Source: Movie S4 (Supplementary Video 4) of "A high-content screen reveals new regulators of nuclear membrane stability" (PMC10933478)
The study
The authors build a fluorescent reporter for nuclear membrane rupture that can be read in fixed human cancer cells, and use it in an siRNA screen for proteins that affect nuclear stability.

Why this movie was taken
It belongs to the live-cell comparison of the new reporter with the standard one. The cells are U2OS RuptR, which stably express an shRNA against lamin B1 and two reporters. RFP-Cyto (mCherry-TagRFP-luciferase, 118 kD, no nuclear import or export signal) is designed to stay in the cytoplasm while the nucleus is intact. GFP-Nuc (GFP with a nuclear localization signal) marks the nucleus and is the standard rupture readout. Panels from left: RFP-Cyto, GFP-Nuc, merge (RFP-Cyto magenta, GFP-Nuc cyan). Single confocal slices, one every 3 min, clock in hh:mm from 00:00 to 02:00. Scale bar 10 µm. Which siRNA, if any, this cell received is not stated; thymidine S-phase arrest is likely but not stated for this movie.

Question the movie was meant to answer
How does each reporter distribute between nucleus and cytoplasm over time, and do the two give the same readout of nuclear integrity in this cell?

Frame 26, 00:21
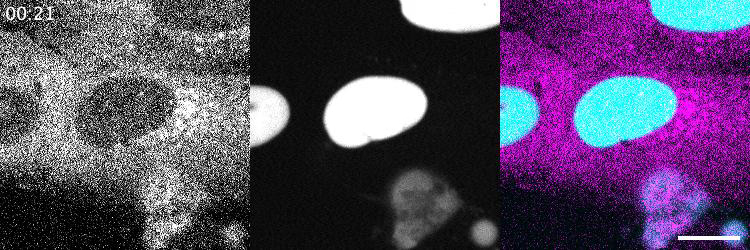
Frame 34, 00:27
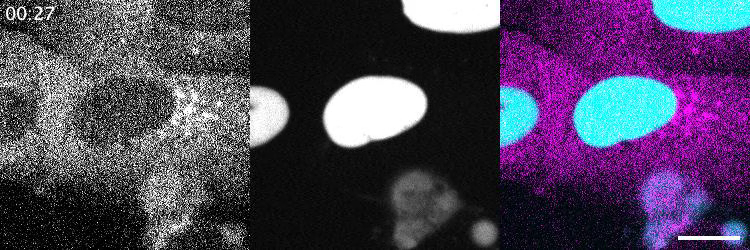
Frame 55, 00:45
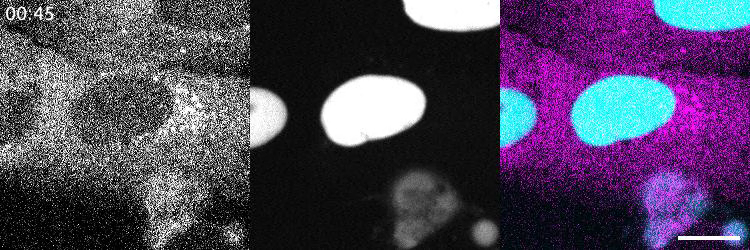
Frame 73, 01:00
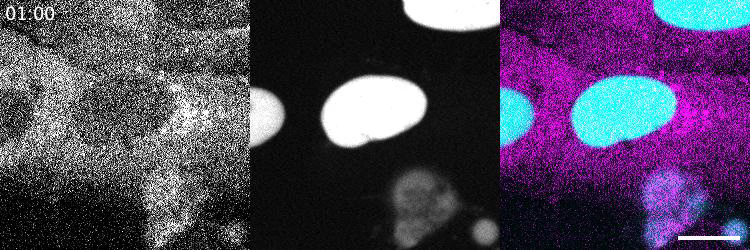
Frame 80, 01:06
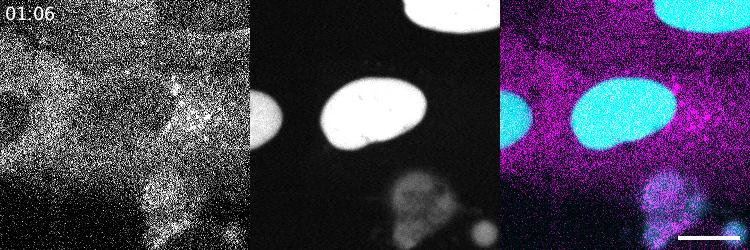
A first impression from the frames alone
One nucleus slowly loses its barrier to a 118-kD protein without a GFP-Nuc burst. Frames: RFP-Cyto in the central nucleus rises from about half of the adjacent cytoplasm to about equal over some 80 min. The two neighbouring nuclei hold their ratios, GFP-Nuc stays concentrated, and no bleb or burst appears at any sample. Known: large proteins cross intact pores only slowly, and a classic rupture mixes the reporters within minutes. Inference: this may be a sustained increase in permeability (altered pores, a tiny persistent gap, or repeated micro-ruptures) and not a simple reporter error. If so, the 'false positive' class could hide a real barrier state that GFP-Nuc misses because import masks it.

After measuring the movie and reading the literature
A "false positive" nucleus probably leaks both ways
In one cell that the authors labelled a false positive, a large cytoplasmic protein slowly fills the nucleus while a faint amount of nuclear GFP, hidden by the movie's display scaling, appears in that cell's cytoplasm, which suggests a real, small and lasting leak of unknown cause.

What is missing comes first. This is one cell, 1 of 3 nuclei in one clipped, compressed, single-slice movie, and no second slow case exists in the three other movies measured. Nothing here tests the cause.

The authors call this nucleus a false positive: the cytoplasmic reporter enters, but the standard GFP-Nuc readout seems silent. The entry is real in the pixels. Across 41 time points, nuclear-to-cytoplasmic RFP-Cyto climbs from 0.46 to 0.93, the nuclear signal rising while its cytoplasm falls; the left neighbour drifts down and the upper one does not change. Entry speeds up near 55 min.

The silence of GFP-Nuc does not hold. The panel is stretched until the nucleus saturates. In the dark background, GFP in the central cell's cytoplasm rises from 2.2 to 5.8 grey levels while the upper cell stays level. The gain reaches 10 µm from the nucleus, is absent around another saturated nucleus, ends near the cell's outline and recurs in the merge panel. Both reporters therefore suggest passage, in opposite directions. Driving RFP entry with the GFP trace reproduces the curve, but both signals rise; detrended correlation is 0.64, and 0.59 in the later half.

Against this reading, the nuclear profile grows about 7% and its GFP edge band widens 14%, so some flattening or defocus is present. It would not readily put GFP 10 µm away, but it may inflate the RFP ratio.

The same measurement finds the ordinary ruptures in S1, S3 and S5, and a flat GFP trace over five hours in an intact S1 neighbour. S3, which the authors accept as a rupture, gains about 3.8 grey levels of GFP in a frame, near S4's 3.7, though display scales may differ. S4 differs in tempo. The Methods require rapid GFP loss for a true rupture, so a slow leak is excluded by definition.

The type of leak is undecided. A persistent small gap suits this rupture-prone line; loosened pores suit the gradual onset; early apoptotic permeability is possible. A cleaved RFP fragment would not explain GFP unless import also declined.

The paper raises pore permeability as a caveat but, in what I read, does not report this GFP leak; Fig. 1 and S1 show no such trace. Small NLS-GFP leakage without rupture markers is known in zebrafish neural crest. This is one further case of a known kind, notable mainly because the label "false positive" is probably wrong for this cell.

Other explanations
(a) Loosened pores (about 25%). FOR: gradual onset, no burst, larger nuclear profile; the authors call RFP-Cyto likely sensitive to pore permeability. AGAINST: force-driven weakening of pores falls with molecular weight (PMC7614780) and the probe is 118 kD. Not separable from a gap here.
(b) Early apoptotic or stress permeability (about 10%, overlapping a). FOR: dying-looking debris beside the cell; early influx of a 104-kDa protein is known (PMC7184752). AGAINST: no shrinkage or condensation in 2 h.
(c) Focus shift, flattening or overlying cytoplasm (about 12%). FOR: single slices, edge band +14%, area +7%; my earlier statement that the edge stayed equally sharp was wrong. AGAINST: neighbours' RFP ratios do not rise, and GFP appears up to 10 µm from the nucleus with a near-flat profile.
(d) Cleaved RFP fragment (about 5%): does not explain the GFP rise.
(e) Import decline alone: could explain GFP, not entry of a 118-kD protein; combined with (d) it would mimic both and is not excluded.
(f) Micro-ruptures shorter than 3 min: not excluded. One GFP step stands out (+1.2 at 69 min, step SD 0.37).
(g) Codec effects on GFP: possible at block edges; the merge panel gives the same regional pattern, but comes from the same source images.

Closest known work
Nearest: PMC13661264 (opened in passages): migrating zebrafish neural crest cells leak a small fraction of nls-emGFP (about 5% nuclear fall) without BAF or cGAS foci; pore stretch suggested. Same: small NLS-reporter leak without a classic rupture. Differs: transient, confinement-linked, in vivo, no large inward probe. Left as new: in one lamin B1-depleted U2OS cell, two-way leakage lasting over an hour with a 118-kD protein entering.
PMC10933478 (source, opened): same cell labelled false positive, with a pore caveat; no GFP leak noted.
PMC7184752 (review, opened in passages): early apoptotic, caspase-independent influx of a 104-kDa protein. Differs: apoptotic stimulus.
PMC7614780 (opened in passages): nuclear force raises pore permeability, less for larger proteins.
PMC13761373 (opened in passages): rupture repair generally 10-15 min. Differs: bursts at blebs.
PMC8657697 (opened in passages): adenovirus infection lets 70-kDa dextran in; lesions seen.
PMC11445188 (opened in passages): laser-induced rupture method; no slow leak in those passages.

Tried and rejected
Rejected: constant-rate entry (AIC -175) and a step at 45 min with no earlier entry (-245); nuclear glare as the source of the GFP rise (upper nucleus and distance profile); a codec block as sole source. Not rejected: partial focus change, since the edge band widens 14%. Uninformative: search for a point of entry. Not used: a brighter GFP box at lower right that falls over time beside cell debris.

